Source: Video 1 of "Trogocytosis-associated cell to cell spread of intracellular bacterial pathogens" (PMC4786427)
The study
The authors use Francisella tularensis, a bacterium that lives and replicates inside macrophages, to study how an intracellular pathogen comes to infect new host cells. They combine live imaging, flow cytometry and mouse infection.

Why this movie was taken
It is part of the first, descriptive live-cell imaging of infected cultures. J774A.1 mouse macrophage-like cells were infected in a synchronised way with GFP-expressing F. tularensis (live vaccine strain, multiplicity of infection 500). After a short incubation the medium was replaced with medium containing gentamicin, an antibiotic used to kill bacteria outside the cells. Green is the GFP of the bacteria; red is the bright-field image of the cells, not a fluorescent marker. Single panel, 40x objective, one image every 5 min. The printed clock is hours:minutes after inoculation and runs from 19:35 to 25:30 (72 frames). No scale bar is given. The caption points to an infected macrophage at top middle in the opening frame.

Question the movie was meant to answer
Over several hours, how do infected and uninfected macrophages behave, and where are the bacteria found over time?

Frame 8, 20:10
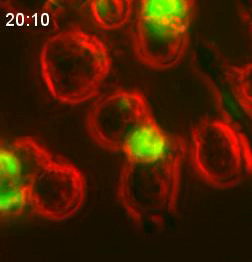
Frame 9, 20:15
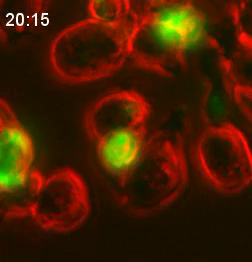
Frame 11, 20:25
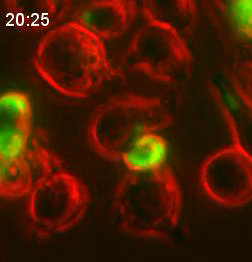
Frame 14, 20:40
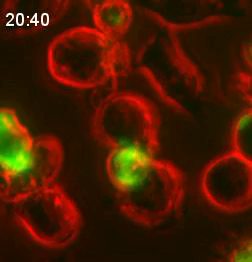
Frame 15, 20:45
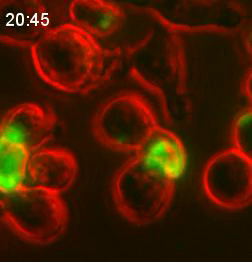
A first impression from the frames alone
One intact, motile donor probably seeds two neighbours, and both keep GFP after it leaves. Seen: the central cell gains a faint focus by 20:05 and the lower cell gains GFP between 21:40 and 23:05. The donor stays round and packed, then crosses a clear gap by 24:15, and both neighbours still hold GFP at 25:30. This rules out simple overlap or glare after departure. Inference: bacteria passed during contact with a live cell. This is the answer the movie was built to give, but one donor supplying two hosts over about four hours suggests some donor cells may be repeat spreaders. The handover itself is never resolved.

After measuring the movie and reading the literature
One infected macrophage infects two neighbours, as published
A macrophage packed with green bacteria squeezes between two clean neighbours, both become and stay green after it moves off, and this is the event the authors themselves describe and mark in their first figure.

The sighting is real: 2 of 2 neighbours of one donor gain GFP after contact and keep it. Three needed tests cannot be run on this movie: z-sections to place the GFP inside the cells, a death dye for the donor, and transfers counted per donor. So entry, donor viability and any 'repeat spreader' class are untested here.

Before contact both neighbours are blank in green. The packed donor reaches the central cell at about 19:50. By 20:05 that cell carries a focus 23 pixels from the donor's edge, peak 83 against a halo of 20-25, with flux 2,957 against a distance-matched maximum of 449. It travels with the cell, though its brightness halves and recovers. The lower cell starts to gain GFP at about 21:20-21:25, earlier than the reader said, with foci of 1,712-2,857 against a near-donor maximum of about 806.

The donor is clear of both at 24:05, brushes the lower cell at 24:10, then leaves. From 24:15 to 25:30 the neighbours hold 19-28k and 35-42k, against -1 to +4k in uninfected cells, with one reading of 10.8k. That excludes glare. The donor stays compact and motile and loses some signal, which fits transfer without proving it. Video 2, the only other movie, also shows one donor and two recipients.

The central cell may receive twice: a donor-side group is clear at 22:00-22:10. It is barely above the near-donor null in the other three frames measured, and spread of the first focus is not excluded.

None of the main finding is new. The Video 1 legend states it, and Figure 1A, taken from this movie, arrows the central cell as the first transfer and the lower cell as the second. The group's 2019 paper says recipients often take several bites of one donor, so even a repeat input is expected.

Against 'repeat spreaders': both donors were picked by the authors, this one touched both recipients for over three hours, and 1 of 1 cell touched briefly afterwards showed no GFP. Long contact is a simpler reading, but it is an inference from three cells. Counting transfers against contact time in many fields would decide it. The finding is true but is the published result of this movie, so it scores low.

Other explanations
1. Glare or overlap from the donor: excluded (<2%). Signal remains after departure, and key foci exceed the distance-matched null maxima.
2. Recipients infected earlier, bacteria then grew: about 3%. Blank before contact and flat afterwards; dim bacteria below detection remain possible.
3. Uptake of free bacteria or debris: about 5-7%. For: another donor passed nearby, and a small top cell had GFP foci by 20:00-20:05; the first focus appears on the far side from the donor; extracellular bacteria can infect BMDMs across a transwell (Fig. 1-S2B), and extracellular bacteria rise by 18-24 h in antibiotic-free medium (Fig. 1-S1A). Against: this movie's medium contains gentamicin, and contact gave more spread.
4. Foci stuck on the outside: about 3%. They move with the cell for hours and the lower cell's signal is spread in its body; the paper puts surface-bound cases at 1% or less in BMDMs.
5. A dying donor being eaten: about 4%. It stays round and motile, and cell-death inhibitors did not reduce infection (Fig. 1-S1B).
6. For the second central group only: spread or division of the first focus, about 40%. Raised from 30% because the first focus varies about two-fold and the group is clear in only 3 of 6 frames measured.

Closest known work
Nearest: PMC4786427 (opened): identical event, same movie, both transfers marked. Nothing is left as new in the main finding.
PMC6499538 (opened as passages): same group, 2019. 'Recipient cells often take several bites of the same donor cell', and recipients typically acquire several bacteria at once. This covers a repeat input into one recipient. Differs: mainly purified primary macrophages. Left as new: only the possible timing of two inputs in one live cell.
PMC4786409 (opened): Insight on the source paper; brief contact, neither cell killed.
PMC12043706 (opened as passages): merocytophagy and Syk; no count of recipients per donor in the passages returned.
PMC1988836 (search entry only): cell-to-cell spread of Cryptococcus by time-lapse; different organism.

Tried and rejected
Glare tested with the donor's radial halo and a distance-matched aperture null: rejected for the first central focus and the lower-cell foci; for the second central group it holds off only in frames 30-32. Constant brightness of the first focus: not upheld, it falls by half and recovers. Growth in recipients after departure: none over 75 min. GFP conservation: inconclusive. Third recipient after 24:15: no GFP focus at 24:20-25:00, but cells overlap and the donor is cut by the frame edge, so one negative at most. Second donor at the top as another spreader: the upper-left cell rises from about 0 to 4-11k without a sharp lasting focus, so not counted. Searches for repeat-spreader cells found nothing beyond the authors' own line of work.

